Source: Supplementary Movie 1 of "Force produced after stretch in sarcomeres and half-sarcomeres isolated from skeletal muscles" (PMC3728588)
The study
The authors use glass micro-needles to isolate single sarcomeres and half-sarcomeres from permeabilised rabbit psoas myofibrils, activate them with calcium (pCa 4.5, about 10°C), stretch some of them while active, and measure force from the displacement of needles of known stiffness.

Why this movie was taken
The text cites it for the single-sarcomere preparation, in which two needles pierce the myofibril just outside the Z-lines and lift it slightly (about 0.5-1 µm) off the coverslip. It is a single greyscale panel with no fluorescent marker; the methods describe oil-immersion phase contrast (×100 objective, further magnified 1.5×). The file has 49 frames of 58 by 94 pixels, with no printed clock, scale bar or labels. The caption gives no details, so the frame interval, the scale, and whether the clip covers handling, relaxing solution, activation or an imposed stretch are not stated.

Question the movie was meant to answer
Can a single sarcomere be held between two micro-needles, and how do the needles and the striated material between them behave during the recording?

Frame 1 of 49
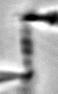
One complete sarcomere, the smallest full contractile unit of skeletal muscle, is held here between two glass needles. In each sarcomere, myosin thick filaments form the central A-band, actin thin filaments reach in from the Z-line at each end, and titin links the thick filaments to the Z-lines. When calcium binds troponin, myosin heads can attach to actin and pull the Z-lines inward. With the membrane permeabilised, the bath sets the calcium, and bending of needles of known stiffness reports the force. The study asks whether force stays raised after an active stretch when there are no neighbouring sarcomeres to redistribute length.

Phase contrast shows protein density, so I read the dense central pair of bands as one A-band split by a paler H-zone, and the fainter band on each side as a Z-line within its pale I-band. Each needle crosses about 40% of a sarcomere length beyond its Z-line, so part of a neighbouring half-sarcomere probably lies in series at both ends, and faint myofibril continues past the lower needle. The A-band fills roughly half the Z-to-Z distance; if it is about 1.6 µm long, the sarcomere is near 3 µm, though blur makes this rough. Clear I-bands argue against strong shortening, so it is probably relaxed or held extended, but one frame cannot reveal calcium or force.

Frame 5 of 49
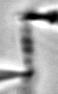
The sarcomere keeps its length over this interval. Both needles, both Z-lines and the A-band shift together by about one native pixel in the same direction, toward the upper needle, with a slight sideways lean. The Z-to-Z distance and the pale I-bands are unchanged within the blur, so the actin and myosin filaments show no resolvable sliding.

Active shortening would instead draw the needles toward each other and narrow both I-bands around an A-band of constant length. The needle gap may be smaller by a fraction of a pixel, but that is too little to count as contraction. The shared shift is probably stage drift or repositioning. If only one needle was moved, the sarcomere carried the other along without measurable strain. The A-band also stays about midway between the Z-lines, so its two halves remain balanced. Constant length does not rule out isometric force, because stiff needles would bend very little.

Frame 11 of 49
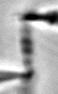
The sarcomere is still holding a steady length, with no sign of an imposed stretch or of active shortening. Needles, Z-lines and A-band settle by up to about one native pixel back toward the lower needle, largely undoing the earlier shift. The lower needle wavers by a similar amount from frame to frame, so this looks more like drift or vibration of the preparation than filament sliding. Any difference between the movements of the two ends is below a pixel.

Both I-bands stay open and the paler H-zone still divides the A-band, so actin-myosin overlap has not changed measurably. The A-band also remains near mid-sarcomere. In other work, titin is known to centre the thick filaments at rest, while activation can let one half-sarcomere shorten at the other's expense; no such imbalance is resolved here. The needles keep their places outside the Z-lines, so the attachment is not visibly slipping. This fits either relaxation or steady isometric force.

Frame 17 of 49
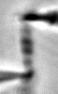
The sarcomere stays at constant length through this interval, with neither stretch nor shortening. Both Z-lines and both needles end where they began, and the lower needle's small waver on the way is no larger than its usual jitter. The H-zone looks marginally clearer by the end, but a difference this slight lies within the frame-to-frame flicker and is not evidence that the actin filaments have withdrawn from the A-band.

The A-band centre remains about equally far from each Z-line, so the two half-sarcomeres are still pulling on the thick filaments evenly as far as this resolution shows. In a relaxed sarcomere, titin on both sides would probably supply that balance; in an activated one, matched cross-bridge force in the two halves could add to it. The steady needle gap means that any force present is not changing enough to bend the needles visibly, so a large rise in force during this interval is unlikely unless the needles are very stiff.

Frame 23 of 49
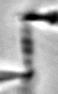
The sarcomere again keeps its length, so nearly halfway through the clip there is still no visible stretch or shortening. Both needles and the bands between them rise together by less than a native pixel and then settle back, which is shared drift rather than filament sliding. The A-band, its paler H-zone and both I-bands keep their proportions.

The Z-to-Z distance spans only about 31 native pixels, so one pixel is roughly 3% of sarcomere length, or about 0.1 µm if the sarcomere is near 3 µm. In other work, a single myosin working stroke is known to move actin by only about 5-10 nm. Cross-bridges could therefore be cycling and holding tension without any visible change here. What the frames do make unlikely is sustained sliding, progressive yielding of one half-sarcomere, or tearing at a needle. The steadiness fits a relaxed sarcomere supported by titin as well as an isometrically active one.

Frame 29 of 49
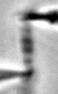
The sarcomere shows at most a hint of shortening here, too small to call a contraction. The whole preparation first settles slightly toward the lower needle, then drifts back toward the upper one. By the end, the lower needle has moved about one native pixel, roughly twice as far as the upper needle, mostly in the last frame. The needle gap is therefore smaller by perhaps half to one pixel.

The Z-to-Z distance changes by less than half a pixel, and both I-bands stay open. Much of the apparent narrowing lies between the lower Z-line and its needle, so it could be needle wobble or slack at the attachment rather than actin sliding past myosin. The H-zone looks less distinct, which deeper actin overlap could cause, but the bands also look softer overall and its contrast has flickered before. If cross-bridges were starting to shorten the sarcomere, the gap should keep closing and both I-bands should narrow around an unchanged A-band.

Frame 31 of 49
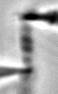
The preparation now clearly shortens between the needles, the first change larger than the jitter. Over two frames the lower needle moves by roughly a tenth of a sarcomere length toward an almost stationary upper needle, closing the gap by roughly 5%. The sarcomere itself barely shortens: both Z-lines and the A-band travel the same way by about 4% of its length, while the Z-to-Z distance and I-bands stay the same within the blur.

Most of the closing lies outside the Z-lines, shared about equally between the two end segments, which probably include neighbouring filaments. A faint band of myofibril beyond the lower needle stays where it was, so the material between it and the needle is drawn out, or the needle has slid along the myofibril. Early activation could let the end segments contract and bend the lower needle. Alternatively, the needle was moved inward, easing tension and letting these pieces recoil or go slack. Force from the central sarcomere alone would tend to stretch passive end pieces, so activation there is not yet shown. Continued closing with narrowing I-bands would favour it.

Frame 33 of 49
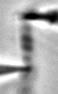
The preparation keeps shortening, more slowly, and the sarcomere itself now seems to be joining in. The lower needle advances by a further 6% of a sarcomere length, the upper needle drifts slightly the same way, and the gap has closed by about 8% since frame 29. This time the loss is shared: the segments outside the Z-lines shrink a little more, while the Z-to-Z distance falls by about 2%. Compared with frame 29 both I-bands are narrower by similar amounts and the A-band keeps its length, so the two half-sarcomeres show no clear imbalance.

This fits actin sliding deeper among the myosin filaments, as early calcium activation would produce, and it weakens slack in the end pieces as the whole explanation. The upper needle is not drawn inward. In later work by the same group, one needle is thin and compliant and moves when the sarcomere is activated, while the other is thick and about ten times stiffer (PMC4453107); the lower needle could be the compliant one here. Equally, it may have been moved inward, so that the sarcomere shortened passively as titin's tension eased.

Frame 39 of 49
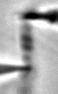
The shortening has stopped, and the sarcomere now holds its new, slightly shorter length. The needle gap stays close to its frame 33 value, changing by no more than the usual jitter. Both needles drift together toward the upper side until about frame 35, then settle partly back, carrying the bands with them. The Z-to-Z distance shows no further lasting fall, the I-bands stay open and a paler H-zone still divides the A-band.

A plateau would follow if cross-bridges had pulled until the bent needle's restoring force matched theirs, leaving the myosin heads cycling at nearly constant length. In other single-sarcomere work, force likewise settles soon after calcium arrives (PMC4453107). It would equally follow if the lower needle had been moved inward and then held, with titin simply bearing less tension. The gap does not reopen, so whatever moved the needle persists. The plateau therefore supports some lasting filament sliding but does not say whether the muscle or the needle drove it.

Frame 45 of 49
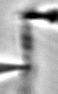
The sarcomere is still essentially holding its shortened length, with no relengthening and no renewed contraction large enough to resolve. Both needles and the bands drift together toward the upper side, mostly by frame 42. The lower needle ends about one native pixel along and the upper about half, so any further closing is only about half a pixel, within the usual jitter.

The H-zone and the I-band beside the upper Z-line look less distinct, and the A-band may sit slightly nearer that Z-line. Deeper actin overlap, stronger in one half-sarcomere, could produce this pattern. But both Z-lines have also faded and the Z-to-Z distance has not measurably fallen, so slight defocus of the suspended sarcomere is at least as likely. The attachments hold without visible slip or tearing. Persistent cross-bridge force against a bent needle, or a passive sarcomere at a reset needle spacing, would both give this plateau.

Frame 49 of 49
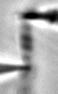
The sarcomere ends the clip still shortened and intact, with no resolvable contraction or relengthening over these last frames. The lower needle holds almost still, then steps back slightly in the final frame, while the upper needle barely moves. The gap reopens by under 1%, within the usual jitter and far short of the earlier closing.

The H-zone and the Z-line near the upper needle are somewhat clearer again, and the measured Z-to-Z distance returns by a similarly slight amount to its frame 39 value. Focus can change both readings together, so their fading at frame 45 was probably defocus rather than deeper actin overlap in one half-sarcomere. The two halves of the A-band stay together between open I-bands, so neither half-sarcomere has visibly collapsed or yielded.

The movie shows that needles can hold one complete sarcomere, with a piece of its neighbour at each end, through a small shortening without tearing. Some sliding of the lower needle along the myofibril cannot be excluded, because it ends nearer its Z-line. No stretch is imposed between the needles. Without the calcium state or needle control, sustained cross-bridge force and a passive sarcomere at reset needle spacing remain possible.

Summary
A sarcomere shortens when calcium lets myosin heads pull actin inward from both Z-lines, while titin tethers and centres the thick filaments. Here the membrane is permeabilised, so the bath sets calcium and needle bending reports force. No clock is given, so times are frame numbers.

From frame 1 to 29 the sarcomere and needles mostly drift together, with Z-lines, I-bands and a split A-band keeping their proportions. Between frames 29 and 33 the lower needle moves toward the nearly stationary upper one, quickly at first and then more slowly, closing the gap by about 8%. The preparation then holds close to this length to frame 49.

Comparing frames 1 and 49 adds up small changes: the gap is about 10% shorter and the Z-to-Z distance about 5% shorter. Most of the loss lies in the segments between Z-lines and needles, chiefly the lower one. Within the sarcomere both I-bands narrow by roughly 7-10% while the A-band changes by only about 2%, as filament sliding predicts. No stretch appears between the needles. Filaments probably slid slightly, but cross-bridge force and passive release at a moved needle both explain this.

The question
The movie answers the holding question clearly and the behaviour question partly. One complete sarcomere, with a divided A-band between two Z-lines, stays suspended between two needles in every frame, without tearing or detachment (frames 1, 17, 49). The needles lie well beyond the Z-lines, so part of each neighbour is held too.

The needles drift or jitter together until frame 29. Then the lower one approaches the upper one, mainly in frames 29-33, and stays there (39, 49). The striated material follows, with its bands in order and neither half-sarcomere collapsing.

Force cannot be read, because calcium, the stiffness of these needles, operator movement and scale are unstated. In related work a compliant needle moves on activation while a much stiffer one does not (PMC4453107), which this resembles but does not prove. Force after stretch is not tested.

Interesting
1. Each end segment is about 40% of a sarcomere long, so the needles probably pierce neighbouring A-bands rather than the Z-line edges. Those partial half-sarcomeres could contract or yield in series. Moderately sure. Test: label α-actinin and myosin, and track each segment during activation.

2. The lower needle's tip looks upturned in frame 29 but straighter, slightly withdrawn sideways and with a darker shaft in frame 39. Axial muscle force alone would not readily do this, so the needle may have been repositioned, changed height or rotated in the myofibril. Low to moderate confidence, as focus also changes its outline. Test: record manipulator position and repeat in relaxing solution with a myosin inhibitor.

3. A faint band of myofibril beyond the lower needle stays almost still while the needle moves away by about a quarter of a sarcomere length (frames 1, 49). The outside material was therefore drawn out, or the needle slid along it. If drawn out, it would pull back on the needle and bias the force reading. Moderate confidence in the motion, low in its cause. Test: cut the myofibril outside the needles and repeat.

